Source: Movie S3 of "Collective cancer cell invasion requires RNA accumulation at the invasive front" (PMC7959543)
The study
The authors set up a three-dimensional culture of human MDA-MB-231 breast cancer cells, grown as multicellular spheroids in matrix, to study how groups of tumour cells behave and where certain messenger RNAs are located in them.

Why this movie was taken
It is part of the basic description of the culture system, giving a more detailed view than bright-field imaging. One spheroid is shown in a single panel. All cells stably express Citrine-CAAX (green), a fluorescent protein targeted to the membrane, used to outline cells and thin extensions; no RNA is labelled. The spheroid was embedded in Matrigel in regular serum for about 5 h, then switched to low-serum medium (0.1% FBS); imaging began about 30 min after the change. Each frame is a maximum intensity projection of a confocal Z-stack (20x objective, 37 °C), one every 15 min for 15.5 h. The printed clock is hours:minutes from the start of imaging. No scale bar is shown.

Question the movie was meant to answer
How do the outline of the spheroid and the arrangement of its cells behave over time in low serum?

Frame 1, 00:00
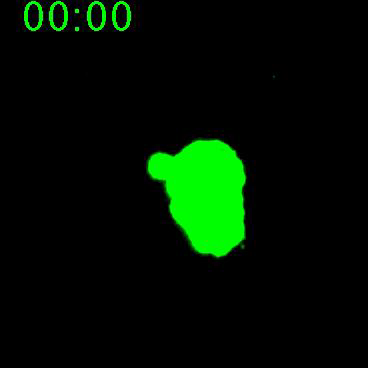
The system is a cluster of MDA-MB-231 cells, a triple-negative breast cancer line, held together in Matrigel, a gel rich in laminin and collagen IV. These cells are mesenchymal-like, and some studies find no E-cadherin in them (PMC6875428); yet in this kind of spheroid culture their movement as a linked group depends on E-cadherin expression (PMC10411857), so E-cadherin, other contacts and shared matrix may all contribute to cohesion. From other work, cells at the rim of such clusters grip matrix through integrins, extend actin-driven protrusions, and can pull on or digest the gel to move out, while actomyosin tension and adhesion keep the group compact. Serum lipids such as LPA stimulate Rho-driven contractility, and serum growth factors stimulate protrusion and division. The switch to 0.1% FBS removes most of that input, although the line's mutant KRAS and BRAF, and factors in Matrigel, may sustain some signalling. The movie asks whether the group then stays compact, rearranges or sends cells outward.

About 30 min after the switch, the spheroid is a compact, tapering mass whose shallow lobes are probably the surfaces of individual rim cells. One rounded bulge, probably a single cell or a small group, sits out from one flank but remains joined. No long, thin extensions cross into the matrix, so invasion is not evident. Citrine-CAAX reports the outer membrane outline well, but the saturated projection hides internal cell borders.

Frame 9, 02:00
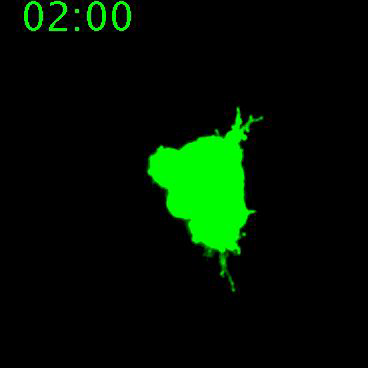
Cells at the rim have begun probing the matrix while the group stays together. A small protrusion appears by 00:15 at the shoulder of the broad end, away from the rounded bulge. By 01:00 it has forked, and it then lengthens on a thickening base. A second, thinner process shows as a nub on the tapered end by 00:30, keeps extending and splits at its tip from 01:30. Their tips advance while the cell mass barely retreats, so these are growing protrusions rather than retraction fibres, probably built by actin polymerisation and held by integrin grip on laminin. Branching fits low contractility: in other cells in 3D matrix, reduced Rho-myosin activity favours long, dendritic extensions. Losing serum LPA could do this here, but delayed adaptation to Matrigel after embedding could too.

By 02:00 short spikes arise elsewhere on the rim. The bulge has broadened and deeper notches separate the flank lobes, suggesting that rim cells are shifting or changing shape. No cell body has left, so this is exploration, not yet escape.

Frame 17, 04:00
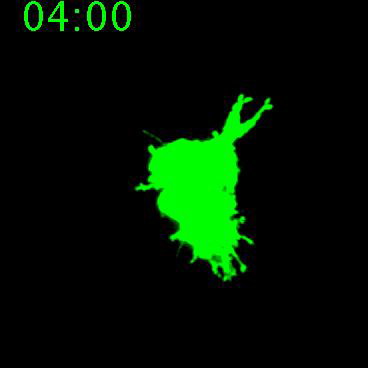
Probing has spread from two sites to much of the rim, and one early protrusion has matured. The forked protrusion pulls back slightly by 02:15, then regrows. By 04:00 its side spikes are mostly gone and two thick arms remain, each dividing again at its tip. This suggests that the cell keeps branches that grip matrix and withdraws the rest; microtubules and cytoplasm probably fill the survivors, though neither is labelled.

At the tapered end, the long thin process is not maintained: several shorter, knobbed protrusions replace it, so early reach alone does not commit a cell to a path. From about 03:30 a process leaves the cleft below the bulge, and a fine one crosses the matrix above it by 04:00.

The bulge meanwhile broadens into the group and its upper notch fills, consistent with cells spreading on neighbours or rearranging. Widespread activity argues against one unusual leader cell, but cannot separate serum loss from matrix adaptation. No cell body has detached.

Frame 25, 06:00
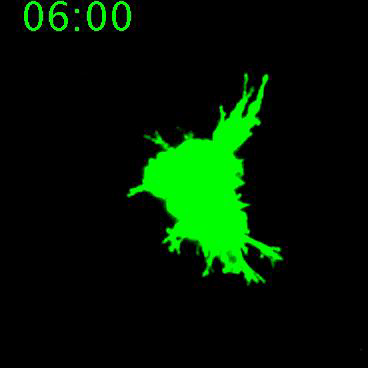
Rim cells are now moving bulk into the matrix behind their protrusions, so exploration is starting to look like invasion. At the shoulder, the two arms draw alongside each other by 04:45. The gap between them then fills from the base, and by 06:00 they share a broad trunk with several thin processes at its front. The tips advance too, so simple retraction cannot explain the widening. Probably a cell body is moving in, pulled by actomyosin against integrin-anchored tips, or a neighbour is following. With internal borders hidden, my earlier assumption that both arms belong to one cell is unproven.

At the tapered end, two processes persist from about 04:45, lengthening and ending in splayed tips, as expected if matrix grip stabilises them. The bulge's surface advances to the base of the process first seen in the cleft, so that process probably belongs to the bulge cell. Low serum has therefore not stopped outgrowth, but every protrusion remains attached to the group.

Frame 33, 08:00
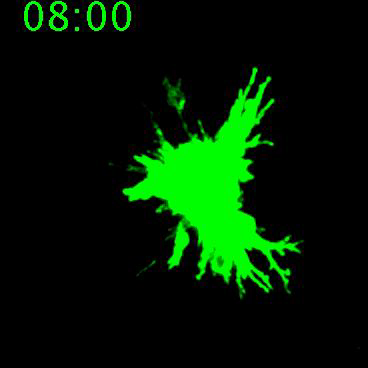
Individual cells are now moving out of the group, though the two clearest cases still trail a connection. A dim, cell-like body shows as a faint patch beyond the broad end by 06:30, moves outward, and by 07:30 is joined to the rim by only a thin, weak strand, probably a trailing tail that myosin has not yet pulled in. Its weak Citrine-CAAX signal suggests low expression or a position partly outside the stack, so escaping dim cells could be missed. Beside the tapered end, a branched protrusion becomes a thick, spindle-shaped body with a narrowed neck by 07:45, as expected if a cell body has moved in and neighbour contacts are yielding. A fine thread arises near that protrusion's side branch at about 06:45 and lengthens outward; its growth favours a living process whose base is too dim or out of the stack over a shed fragment.

Elsewhere the group advances without separating: the bulge tapers into its widening process, and the shoulder trunk, after a slight pullback, extends again by 08:00. The flanks between outgrowths hollow, consistent with cells being drawn from the core.

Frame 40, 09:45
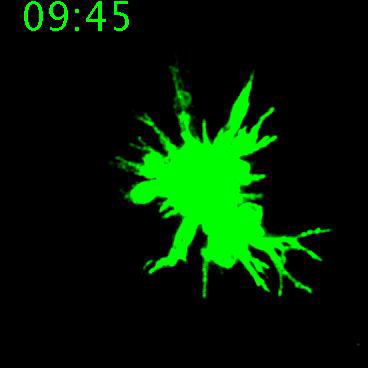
The group is holding on to its escaping cells: the outgrowths are being refilled or reshaped more than they are separating. Beside the tapered end, the spindle-shaped body's neck holds a fainter, cell-like patch from 08:30 to 09:15, then becomes thick and bright by 09:30. The neck has therefore not given way; probably a neighbour follows the leader along the same path. The leader's front meanwhile bends outward, nearly meeting the fine thread. At the broad end, a brighter stem grows along the dim cell's tail by 08:45 and merges with it by 09:00, either a second cell arriving or the tail filling. The joint mass then hangs by only a faint strand at 09:15, before a bright process from the rim refills the path at 09:30–09:45, so this near-release is also undone.

At the shoulder, the trunk resolves into one smooth spear and shorter processes behind clefts, with no net tip advance, supporting more than one cell there. The bulge's process swells into a knob while a tapered-end lobe loses spikes and rounds; local contraction, cell-body movement or mitotic rounding could explain these, but no division is visible. The branched tapered-end processes keep lengthening, so contraction and protrusion probably differ cell by cell.

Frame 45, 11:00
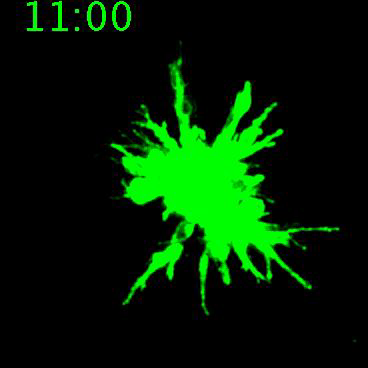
Cells are now entering the matrix in file along shared paths, still linked to the group. Beside the tapered end, the leader pushes its tip steadily outward, the fine thread merges with its flank by 10:30, and it keeps a second, shorter branch from about 10:15. As its bulk advances, the neck thins into a faint, hollow outline by 10:45, as Citrine-CAAX would show for a follower cell or a stretched rear; the junction may be weakening, but it has not broken.

At the broad end, the faint column containing the dim cell fills and brightens into one continuous strand by 10:45, while its tip gains only a little ground. A dim rounded outline lies beside the strand, nearer the group. A bright follower may have filled the path and passed the dim cell, or the dim cell itself may have moved into the stack or lengthened; either way the path stays tied to the group.

The shoulder spear loses tip length and becomes club-shaped over a narrower stalk, probably because contraction draws its body forward. At the tapered end, one branch lengthens, another shortens, and their bases fill with cell mass. The thin process nearby also swells behind its advancing tip, and the rounded lobe sends out a new protrusion, so its rounding was not lasting withdrawal.

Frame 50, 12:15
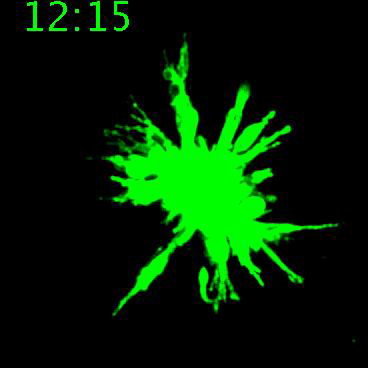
One invading cell now releases its rear, while the leader's link to the group thins and is renewed. Beside the tapered end, the leader withdraws its second branch and becomes a single spindle. Its rear rounds off by 11:30, and its connection shrinks to a faint strand by 11:45. A process from the group thickens that link again by 12:00; the follower probably extends along the leader's track without fully losing contact. The nearby thin process proves to be a cell: its rear leaves the group by 11:45 and stays clear through 12:15, although its front hooks to meet, at least in projection, a neighbour's fan of new processes. Myosin contraction and adhesion turnover probably free such rears.

At the broad end, a thick body fills the stalk by 12:15, beneath a forked front. Small hollow outlines beside it could be cells, blebs or vacuoles. Behind the shoulder spear, another cell becomes spindle-shaped with a tapered rear, while the spear's tip gains no ground. Low serum clearly permits cell-body translocation.

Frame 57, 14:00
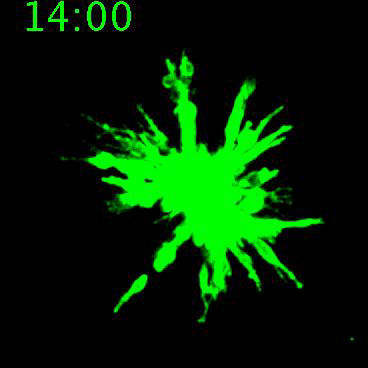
The leader beside the tapered end has separated from its follower, after their junction narrowed and thickened once without breaking. Their junction pinches at 13:30, thickens at 13:45 and is open by 14:00. The leader's tip barely advances meanwhile, so separation comes from shortening of the cells' facing ends, probably by actomyosin contraction pulling on a yielding cell-cell contact. The blunt follower remains joined to the group. The hooked cell's neighbourhood is remodelled: the fan contracts and one thin process extends outward, though its owner is unclear.

Elsewhere, reach and bulk trade off. At the broad end, the front retracts into rounded, hollow outlines while the thick body behind it stays; blebbing, rounded cells or shedding could explain this. The long tapered-end process shortens until about 13:15, then holds its length and thickens. The lobe next to the bulge's outgrowth, on the side toward the broad end, rounds into a knob at 13:45, then becomes a spindle trailing outward into a fine thread, suggesting another cell body following its protrusion; the bulge's own knob has become a spiky, fainter edge. The rounded lobe sprouts fine branches, so exploration continues.

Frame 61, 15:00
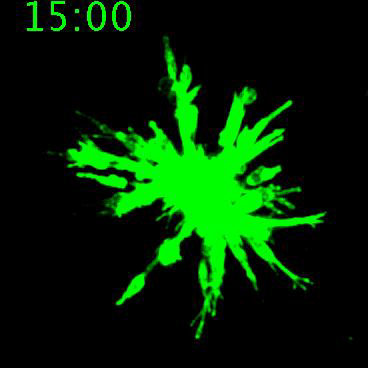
One cell breaks free of the group while another release is undone. On the bulge's flank, a process proves to be a whole cell: its tip advances while its rear rounds off by 14:45, and by 15:00 it is a free spindle with a gap behind it. Front traction on matrix and myosin-driven rear release probably act together. A hollow-looking cell near the branching rounded lobe is edged by dark clefts, but faint membrane still joins it to the group, so it has loosened rather than left.

The separation of the leader beside the tapered end is brief: a faint link to its follower is back by 14:15 and strong by 14:30. The follower then rounds up toward the group and the leader's tip slips back, drawing their link into a thin tether; adhesion persists under tension. The thin process nearby makes the longest steady advance at the tapered end.

The outgrowth beside the bulge splays into a spiky, advancing front, and tapered-end tips fork again. At the broad end, a slender process regrows well past its retracted front, arguing against simple decline, while the shoulder spear shortens behind a hollow, rounded tip. Protrusion remains vigorous late in low serum.

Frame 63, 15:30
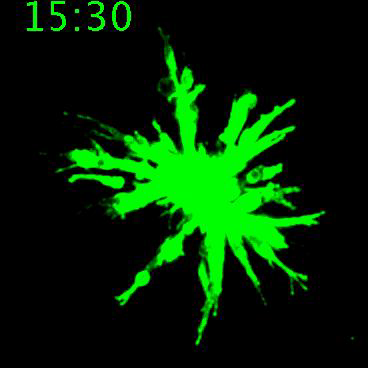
The group ends the movie as a still-cohesive core radiating invading cells and strands, with movement continuing rather than winding down. On the bulge's flank, the freed spindle keeps its gap: its front advances while its rear creeps only slightly, so it lengthens more than it travels, as expected if matrix traction at the front runs ahead of myosin-driven rear retraction.

Beside the tapered end, the leader's body rounds and slips slightly back while its tip splays without advancing. The follower stretches toward it and the tether thickens and shortens, so this link is being rebuilt, not broken. The hollow-looking cell hardly moves and stays faintly attached; its dark centre could be nucleus or vacuole.

Fine processes lengthen at the broad and tapered ends and from the outgrowth beside the bulge, while side branches are pruned and the shoulder spear keeps shortening.

Low serum thus permits lasting invasion, mostly in linked strands with few releases. This spheroid alone cannot show that serum loss causes it.

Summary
MDA-MB-231 cells at the spheroid's rim turn a compact mass into a core radiating strands, and the group's projected area grows about 2.6-fold. They probably do so by actin-driven protrusion, integrin grip on Matrigel and myosin-driven movement of the cell body and rear; only the membrane is labelled. At 00:00 the group is compact, with one bulge and no long extensions. Probing starts at the shoulder of the broad end by 00:15 and covers much of the rim by 04:00. Around 04:45–06:00 cell mass fills in behind the tips, and by 08:00 cell bodies move outward on narrow links. From 09:45 to 11:00 strands fill as cells appear to follow one another along shared paths. True breaks are few and often brief: a thin cell beside the tapered end frees its rear by 11:45, and the leader there parts from its follower at 14:00 but is relinked from 14:15. A spindle on the bulge's flank is free by 15:00, and its front edges outward by 15:30. Individual processes retract, branch and regrow throughout, so outward movement is uneven but sustained.

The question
In low serum the outline changes from compact and smooth (00:00) to branched (06:00), then to a star of thick strands (09:45–15:30). Rim cells become elongated and point outward, mostly in linked files around a cohesive core, with few cells separating (14:00, 15:00–15:30). For outline and rim arrangement, the movie answers clearly. For the interior it answers only partly, because the saturated projection hides cell borders and sorting or rearrangement in the core cannot be followed. Some apparent gaps still contain faint membrane, and apparent contacts may be overlaps in depth. This one spheroid has no serum control of its own. A companion bright-field spheroid in regular serum shifts its lobes but stays compact for 20 h, while another in low serum forms strands; this fits the published use of serum withdrawal to induce linked invasion in this line (PMC10411857). In other companions, strands mostly withdraw under an integrin-blocking antibody but persist under control antibody, which supports the integrin part of the mechanism.

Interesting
1. Leader and follower thin their link, part and reconnect (11:45–15:30). Followers may reuse matrix tracks, or junctions may re-form under tension. The 14:00 gap and the rejoining are fairly certain; the mechanism is not. Mosaic two-colour spheroids with E-cadherin depletion, since linked invasion in this culture depends on E-cadherin, plus matrix imaging with protease inhibition, would separate these.

2. Reach and bulk trade off. Shoulder tips reach far by 06:00, peak near 08:15, then shorten by 15:30 while thick bodies occupy the strand. Early protrusions may secure a path, with later contraction moving the body along it. I am moderately confident of the pattern. Myosin and actin reporters, traction measurements and timed ROCK inhibition could test it.

3. Hollow, rounded outlines appear at the broad end and near the branching lobe (11:00–15:30). They could be cells with unlabelled interiors, vacuoles, blebs or dying cells; I am unsure which. Nuclear, caspase and membrane-integrity reporters, with unsaturated Z-sections, would distinguish them.

